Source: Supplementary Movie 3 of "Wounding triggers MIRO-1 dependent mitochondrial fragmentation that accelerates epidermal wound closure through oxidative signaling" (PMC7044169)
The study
The authors wound the epidermis of living adult C. elegans with a laser or a microinjection needle, film the tissue by confocal microscopy, and test how mitochondrial shape and wound repair relate, using mutants and drugs.

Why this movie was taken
It views F-actin and mitochondria together in the epidermis of a wild-type animal that is wounded. Green is GFP::moesin (Pcol-19-GFP::moesin), which labels epidermal F-actin; red is mito::mKate2 (Pcol-19-mito::mKate2), which labels the matrix of epidermal mitochondria. Single panel, both colours overlaid. The wounding method and the exact moment of wounding are not stated for this movie. The printed clock runs from 00:00 to 01:24 over 85 frames, about one clock step per frame; the legend says only that time is in minutes, so whether the clock reads hours:minutes or minutes:seconds is unsure. Scale bar 10 µm.

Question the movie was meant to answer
What, if anything, happens to F-actin and to mitochondria in the epidermis around a wound, where, and in what order?

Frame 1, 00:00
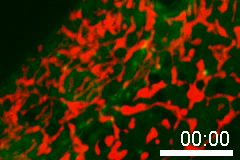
The tissue is the adult worm's epidermis, mostly the giant syncytium hyp7, which secretes the cuticle and seals the body. Because many nuclei share one cytoplasm, a puncture damages part of a continuous cell rather than killing one cell among neighbours. Known work shows that Ca2+ floods in after wounding and that F-actin then gathers into a ring that closes around the wound. Mitochondria, which supply ATP, buffer Ca2+ and release reactive oxygen species, could shape that response, so the movie asks whether they change and whether they do so before or after actin.

At this moment the mitochondria look largely connected: mito::mKate2 fills branched tubules joined to thick, sheet-like junctions, with some separate short pieces. Thin, roughly parallel tubules run in a diagonal band, probably where the epidermis is flattened over body-wall muscle. The rounded, matrix-free gaps may hold vesicles, lipid droplets or nuclei. GFP::moesin is weak and diffuse, with small puncta and faint streaks along that band, so F-actin is not concentrated in any ring.

I see no clear wound or repair structure. The tissue may be unwounded or only just injured; the frame cannot say which, and the isolated mitochondria could simply be a single optical slice through a network.

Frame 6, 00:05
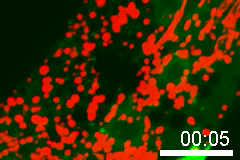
The epidermis has now almost certainly been wounded, and its mitochondria have broken up before any actin ring is visible. The views from 00:00 to 00:04 are one held image, so it was probably a pre-wound reference, and nothing shows how the network behaved in between. By 00:05 a gap about 7 µm across lacks both mito::mKate2 and GFP::moesin, most likely the puncture. Around it the branched tubules have become separate round bodies, some clustered at the wound margin, while elongated mitochondria persist farther away on one side.

This pattern suggests a signal spreading from the damage through the shared cytoplasm, probably Ca2+, driving fission or swelling of the matrix; rounding alone cannot separate the two. Other work in this tissue found that fragmentation needs Ca2+ and the outer-membrane protein MIRO-1 but not the fission protein DRP-1 (PMC7855202), and companion laser-wound movies show rounding within tens of seconds. Here no mitochondrion can be matched between the two views, and the true delay after wounding is unknown.

GFP::moesin remains diffuse with a few puncta and does not outline the gap. A bright patch at the field's edge lies well away from it and is of unclear origin.

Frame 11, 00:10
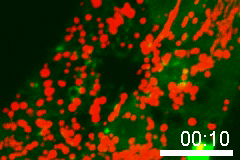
F-actin is starting to assemble around the wound and dim GFP::moesin is already filling its rim, while the mitochondria, already fragmented, change little. GFP::moesin was nearly featureless at 00:05. From about 00:07, small foci appear and flicker among the mitochondria near the wound, and by 00:09-00:10 they are brighter and more numerous on both sides, with faint patches along part of the gap's margin. This is local, patchy assembly, not yet a continuous ring. The area free of GFP::moesin falls by about a third, from roughly 38 to 25 µm², yet the mitochondria-free zone around it stays about 8 µm across. Cortex or cytoplasm is therefore probably moving or assembling inward without the organelles, although the early edge is dim. Visible fragmentation precedes clear actin build-up.

Some foci abut or overlap mitochondria, and at 00:10 a small actin ring, roughly 1.5 µm across, surrounds a matrix-free spot beside the wound. It may coat a vesicle, or a mitochondrion that is out of focus or has lost its matrix signal. In other cells, Ca2+ triggers brief actin assembly on mitochondria; something similar is possible here, but the overlap could also be cortical actin lying above them.

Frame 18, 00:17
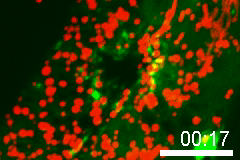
The epidermis is gathering F-actin into a broken ring while the wound narrows steadily. At 00:10 GFP::moesin foci were scattered. By 00:14 a bright patch sits on one margin and persists to 00:17, and from 00:15 foci on the opposite side merge into an arc roughly 6 µm long, about 2 µm behind the gap's edge, while some foci farther out fade. Local assembly, inward flow of cortical actin, or both could do this. Fainter GFP::moesin spreads inward ahead of these foci: the marker-free gap shrinks by about a third, from roughly 25 to 16 µm², to a mean width near 4.5 µm. Closure has therefore begun before the ring is continuous.

The arc runs through a cluster of fragmented mitochondria, and actin also lines a few rod-shaped ones, one well away from the wound. That could be actin on the mitochondria or cortical actin above them. Small actin shells come and go within a few clock steps: the one seen at 00:10 brightens then fades, and others appear elsewhere. Such turnover suggests brief coats on vesicles or organelles.

Mitochondria stay mostly round; some clumps on the less affected side look more beaded, so fragmentation may still be spreading slowly.

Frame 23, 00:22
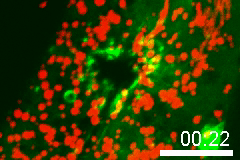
The epidermis is now building F-actin directly at the wound edge, turning scattered foci into a nearly encircling but still broken ring. On one margin, loose GFP::moesin foci condense into a bright bar from 00:19 to 00:22. On the opposite side, a thin, straight cable appears at about 00:19, strengthens, and runs off along a mitochondrial rod beside the wound. The gap keeps narrowing meanwhile, losing about a quarter of its area to reach roughly 5.5 by 4 µm. Earlier work in this tissue found that closure depends on Arp2/3-driven polymerization and is opposed by non-muscle myosin (PMC7855202), so the straight cable need not mean purse-string contraction.

The bright patch on another margin vanishes between 00:18 and 00:19, so it was transient. A new actin shell, roughly 1.5 µm across, forms around a matrix-free spot by 00:20 and brightens, while actin along the distant rod fades.

Mitochondria remain fragmented with little further change, so actin is being reorganized around an already altered population.

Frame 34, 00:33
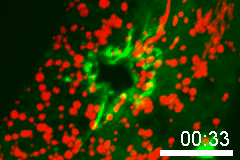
The epidermis goes on closing the wound, more slowly than at first, as actin-rich cortex fills a notch and the ring becomes more complete. The gap shrinks from about 5.5 by 4 to 5 by 3.5 µm, and its outline becomes rounder. Closure is uneven. On one margin a dark notch opens at 00:24-00:25, bounded by faint curved GFP::moesin strands; these widen into a sheet by 00:28, and the notch is filled by 00:33. Branched actin polymerization pushing the membrane forward would fit this, though contraction or resealing could contribute.

The ring keeps remodelling. The straight edge cable fades after about 00:26, so it was not a stable purse-string, while other strands form roughly radially, one from about 00:28 and another bright by 00:33. These may anchor the ring or follow existing cortical tracks. The actin shell is gone by 00:26. The ring's dimness at 00:30-00:31 affects the whole field, so it is not disassembly.

Mitochondria stay fragmented, with no clear recovery of the network. Some lie between a thin actin rim at the wound edge and the outer arc, so actin is assembling on both sides of them rather than only coating them.

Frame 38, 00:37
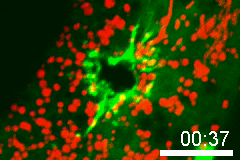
The epidermis is now concentrating its F-actin into a few thick bundles at the wound edge, without measurably closing the gap, which stays about 4.5 µm across. On one margin, the lacy GFP::moesin condenses between 00:33 and 00:35 into a bright wedge continuous with its radial strand. On the opposite margin, the other radial strand thickens and joins the edge actin, while its faint outer tail disappears. Meanwhile the outer arc breaks up and a bright patch on a third side dims, so the ring is being redistributed rather than simply growing. Bundling of existing filaments and new assembly would both look like this; the radial strands may carry tension, but nothing here measures it.

The fragmented mitochondria can be followed individually, and they neither visibly fuse nor move toward the wound. Bulk cytoplasmic inflow is therefore unlikely over this interval, which favours local assembly or movement of cortical actin independent of the mitochondria.

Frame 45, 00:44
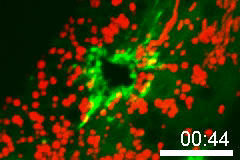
The epidermis is closing the wound again: after holding steady to 00:40, the gap loses about a fifth of its area, mostly between 00:40 and 00:42, reaches about 4.5 by 3 µm, and becomes more angular. F-actin fills the lost space. On one margin the separate GFP::moesin patches merge into a mesh reaching the edge, and on the opposite margin the thin rim widens inward while the mitochondria behind it stay put. This supports actin-rich cortex advancing ahead of the organelles, probably by branched polymerization, though contraction could contribute.

The thick bundles were not all lasting. The bright wedge loses its radial strand by about 00:40 and loosens into a lacy patch, whereas the opposite strand persists and thickens. A streak near the long mitochondrion, already present beside the fading strand, lengthens and sharpens from about 00:42. Closure continuing without the first strand argues that it was not essential at this stage.

Mitochondria remain round, with no visible fusion. Their joint displacement at 00:44 is movement of the whole tissue, not migration toward the wound.

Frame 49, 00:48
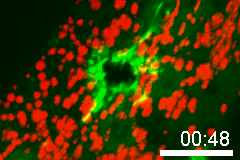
The epidermis is consolidating its actin ring and narrowing the wound together. GFP::moesin thickens into a nearly continuous band by 00:46 along margins that were lacy at 00:44, and stays that way. The streak near the long mitochondrion also brightens and now runs into the edge actin, while the opposite radial strand persists. Local polymerization or bundling could produce these changes. If these strands bear tension, they could link the ring to surrounding cortex, but that is a guess.

Actin fills one corner of the gap by 00:46, and by 00:48 the opening has lost over a quarter of its area, from about 7.5 to 5.5 µm². It is still about 4 µm long but only about 2.5 µm wide. Its much narrower look at 00:47 is not sustained, so I would not call it a burst of closure.

The mitochondria remain fragmented: at 00:46 they keep the round shapes and positions of 00:44. Their slanted, stretched look at 00:48, which affects the whole field and also came and went at 00:45, is probably tissue motion during scanning, not fusion or network recovery.

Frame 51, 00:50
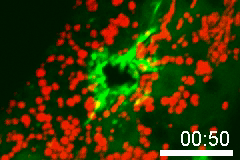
The epidermis is pushing actin into the wound from one side, changing the shape of the gap more than its size. On the margin joined to the streak near the long mitochondrion, GFP::moesin fills a corner of the gap and forms a short, blunt projection, present at 00:49 and still there at 00:50. The opening becomes roughly triangular but stays about 4 µm along its longest axis. A jagged, advancing edge fits local branched polymerization better than an evenly tightening ring, although uneven contraction could also produce it.

The streak itself thickens into a bar continuous with the edge actin, so filaments are being added or bundled there. The opposite strand shows a longer tail at 00:49 that dims by 00:50, too brief to call growth.

The mitochondria look round again, in much the same arrangement, supporting tissue motion as the cause of their stretched look at 00:48. They remain fragmented, with no sign of network recovery as actin continues to remodel.

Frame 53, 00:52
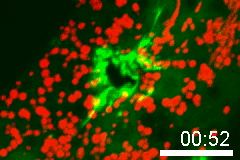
The epidermis is again advancing actin into the wound from one side, this time as a broad mesh rather than a single projection. Between 00:51 and 00:52, lacy GFP::moesin spreads about 1-1.5 µm inward from the margin joined to the streak, turning the triangular opening into an oblique slit. The slit is still about 3.5-4 µm long but only about 2 µm wide, so the wound narrows across one axis, not evenly all round. The small holes in the mesh suggest merging protrusions built by branched polymerization, though a slight focus change, hinted at by mitochondria appearing at the tissue's edge, may exaggerate the step.

The bar behind this margin loses its continuity, leaving a bright knob, while the mesh in front grows. Filaments may be recycled from one to the other, or a tether may be releasing. The opposite strand persists.

Mitochondria remain round and keep their arrangement, so actin again moves inward without them.

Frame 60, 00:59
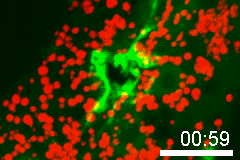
The epidermis is bundling its F-actin while the wound closes a little further. On the side opposite the earlier mesh advance, the lacy GFP::moesin sharpens after 00:56, and by 00:58-00:59 it is a smooth, curved cable about 7 µm long. A thin break separates it from the actin across the wound, so the ring is now two thick lobes. Crosslinking or myosin could gather filaments this way; the smooth curve hints at tension but does not prove contraction.

The mesh advance seen at 00:52 did not fully hold: by 00:54 that margin is toothed and the gap somewhat wider. From there the gap loses about a third of its area, to about 3 by 1.5-2 µm at 00:59, with a ragged edge. Protrusion there probably alternates with retraction, though focus may contribute. The bar I thought might be releasing was rejoined to the ring by 00:54, so it was not a lost tether.

Mitochondria stretch only briefly at 00:56-00:57, with tissue motion, and remain fragmented in the same arrangement.

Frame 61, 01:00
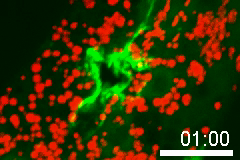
The epidermis holds its repair structure while the surrounding tissue is displaced. The wound stays about 3-3.5 µm long with a ragged edge, and the two thick GFP::moesin lobes are still separated by a thin break. The curved cable now bends more sharply, but the mitochondria beside its lower end shift with it by nearly 2 µm, and farther than those beside its upper end. The whole field has turned and sheared, so the new bend is not evidence of contraction. The mitochondria stay round, which argues against a scanning distortion. Body movement or a local bulge could do this; just below the cable's lower end a small zone poor in both markers is starting to open.

The cable's lower end keeps touching the same mitochondria despite this shift. They could be linked, or simply embedded in the same cytoplasm and cortex. On the opposite margin, F-actin looks slightly more spread along the edge, too small a change to call assembly. The strand beside the long mitochondria persists, and the mitochondria remain fragmented.

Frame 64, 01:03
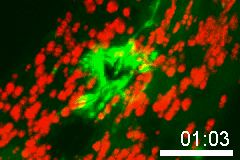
The epidermis is reconnecting its split actin ring while something beneath or within it pushes the neighbouring cytoplasm aside. By 01:02, GFP::moesin bridges the breaks between the curved cable and the actin on its two sides, leaving a nearly continuous ring. Local polymerization or sliding of the lobes could do this. The gap remains about 3-4 µm long at 01:02. Its smaller, streaked look at 01:03 coincides with field-wide slanting of the mitochondria, so it is not yet evidence of closure.

Below the cable's lower end, the zone lacking both markers that was just opening at 01:00 expands quickly at 01:01, reaches about 7 by 5 µm by 01:02 and persists. Mitochondria shift away and crowd along its edge, which suggests displacement rather than matrix loss or fusion. It could be a swelling vacuole or underlying tissue bulging into the plane, and it may also have helped bend the cable.

The radial strand beside the long mitochondria thins near the ring by 01:02, so its filaments may be disassembling or leaving focus.

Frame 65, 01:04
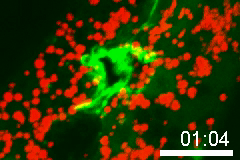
The epidermis now has an almost continuous actin collar around a narrow wound. The mitochondria are round again, so their slanted look at 01:03 was tissue motion. With that distortion gone, the gap is still a slit about 3.5 µm long but only 1-1.5 µm wide, so part of the narrowing seen at 01:03 was probably real. GFP::moesin forms a broad sheet on the margin nearer the long mitochondria, which fits actin-rich cortex spreading in from that side, though contraction could add to it. The similar slit at 00:52 reopened, so this may not last.

Fragmented mitochondria remain outside the collar, with no sign of fusion. A small dark pocket separates some of them from its rim, so actin and mitochondria are not everywhere in contact. At the cable's lower end, actin still overlaps a mitochondrial rod.

The marker-free region below persists at about 6 µm, sharply bordered, favouring a real vacuole or bulging tissue over a scanning distortion. The radial strand remains faint near the ring.

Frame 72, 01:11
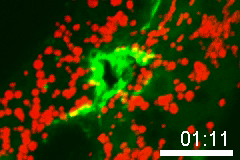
The epidermis is holding the wound at its narrowed size while strengthening the actin collar. The gap briefly widens at one corner at 01:05-01:06, as the inner sheet draws back, then returns by 01:08 to a slit about 3.5 by 1.5 µm. Unlike the slit at 00:52, this one has so far lasted. On the margin opposite the sheet, loose GFP::moesin strands condense by about 01:06 into a solid band, and an outlying knob disappears. Compaction by crosslinking or myosin fits this, as does new assembly. A small actin-poor pocket opens in the sheet by 01:08 and remains; it could hold a vesicle.

From the cable's lower end, F-actin extends 2-3 µm along mitochondria bordering the marker-free region, becoming clear at 01:08-01:09. Cortex may be assembling on that boundary, or existing actin may be rotating into the optical plane.

Some mitochondria there crowd into columns, but their bead-like outlines persist, so this does not establish fusion. The radial strand still fades before reaching the collar.

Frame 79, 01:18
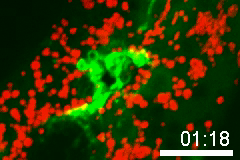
The epidermis is narrowing the wound again while shifting F-actin within its collar. The slit, about 3 µm long at 01:11, shortens to about 2-2.5 µm from 01:12 as faint GFP::moesin fills its upper arm, then by 01:17-01:18 becomes a compact opening about 1.5 µm across. This latest step still needs to last, since earlier narrowings reversed.

The solid GFP::moesin band opposite the sheet was not a stable cable: it loosens into loops around 01:16, while actin at its lower end thickens into a broad bar by 01:17-01:18. Local disassembly with new assembly, or filaments sliding along the collar, could do this. Just outside the loosened band, an actin shell about 1.5 µm across appears around 01:16 and brightens around a matrix-free centre, probably a coated vesicle or a curled cortical fold. Farther along the same side, a dark, matrix-free pocket has appeared by 01:18.

Actin now lines more of the marker-free region's border, which favours a real cortical or vacuolar boundary. Mitochondria remain round and fragmented, in much the same arrangement, without visible fusion.

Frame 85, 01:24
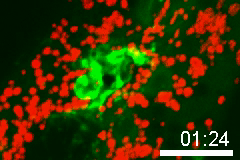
The epidermis is holding the wound at about 1.5 µm while turning its F-actin onto a round compartment beside it. The narrowing seen at 01:18 has therefore lasted, but the gap is still open when the movie ends.

A dark, matrix-free pocket about 3.5 µm across already sat outside the collar at 01:18. GFP::moesin faintly outlines it by 01:21, then coats it thickly at 01:23-01:24. Because the pocket precedes its coat, actin is probably assembling on an existing vacuole or membrane infolding. The smaller shell nearby fills in by 01:21 and has largely dispersed by 01:24, as a shrinking coated vesicle would, or one drifting through focus. Both could belong to membrane retrieval after injury, but that is a guess.

The broad bar thins from 01:20, and actin along the mitochondria bordering the marker-free region fades, so neither was permanent.

Mitochondria stay fragmented and in place. Over the movie, fragmentation comes first, then actin foci, with the wound already narrowing as they gather into a broken ring; closure is fastest before 00:22 and slow and uneven afterwards, without visible network recovery. That order alone does not show that fragmentation drives actin assembly.

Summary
The adult worm epidermis is largely one syncytium, so a puncture must be sealed by cytoplasm and cortex that the whole tissue shares. In the single image held from 00:00 to 00:04, its mitochondria form a branched, largely connected network and F-actin is diffuse. By 00:05 a gap about 7 µm wide has appeared and the mitochondria around it are mostly separate, round bodies. A Ca2+ wave through the shared cytoplasm is the probable trigger, but it was not imaged. F-actin foci appear from about 00:07, gather into a broken ring by 00:17–00:22, and thicken into a collar, nearly continuous by 01:02–01:04. The actin-free gap narrows fastest early, losing about two thirds of its area by 00:22, before the ring is complete. It then shrinks slowly and unevenly: about 5 by 3.5 µm at 00:33, 4 by 2.5 µm at 00:50, and 1.5 µm at 01:24, still open. Actin sheets advance and retreat while bundles form and dissolve, which fits branched polymerization better than a steadily tightening purse-string. Earlier work agrees: closure here needs Arp2/3 and is opposed by non-muscle myosin (PMC7855202), though neither was tested in this movie. The mitochondria do not follow: the zone they leave clear stays about 8 µm wide, and they show no clear network recovery.

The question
The movie answers this partly. Mitochondria respond first and widely: the network of the first image is largely fragmented by 00:05, across most of the field, with some elongated mitochondria remaining on one side. F-actin responds later and mostly at the wound: foci by 00:10, a broken ring at 00:22, a thick collar by 01:03, and a much smaller gap at 01:24. The order is clear at this time resolution. The moment of wounding and the start of fragmentation fall between the held first image and 00:05 and were not seen. The clock most likely reads hours and minutes, because in other recordings actin takes minutes to reach a wound in this tissue (PMC7043892). Round mitochondria could reflect fission, swelling or both. Nothing here shows that fragmentation causes actin assembly or helps closure.

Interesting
1. F-actin forms transient shells about 1.5 µm across (00:10, 00:22) and coats a larger, pre-existing pocket at 01:23–01:24. These may be membrane compartments being retrieved after injury. I am confident of the shells, unsure of their identity; similar shells appear beside a wild-type wound in a companion movie. Membrane, endosome and outer-mitochondrial markers with z-stacks would test this.

2. A few mitochondria stay elongated on one side, one close to the wound (00:22, 00:50), so distance alone does not set the response. Local Ca2+, microtubule attachment or a different tissue layer could protect them. I am fairly confident of the pattern, not the cause. Other work found that wound-induced fragmentation needs MIRO-1 and Ca2+ but not DRP-1 (PMC7855202), so imaging Ca2+, MIRO-1 and microtubules together would help.

3. A marker-free region opens beside the collar at 01:00–01:02, displaces mitochondria, and actin later lines part of its border. It could be a vacuole or bulging underlying tissue. Confidence in the displacement is moderate; membrane and muscle markers in three dimensions would distinguish these.

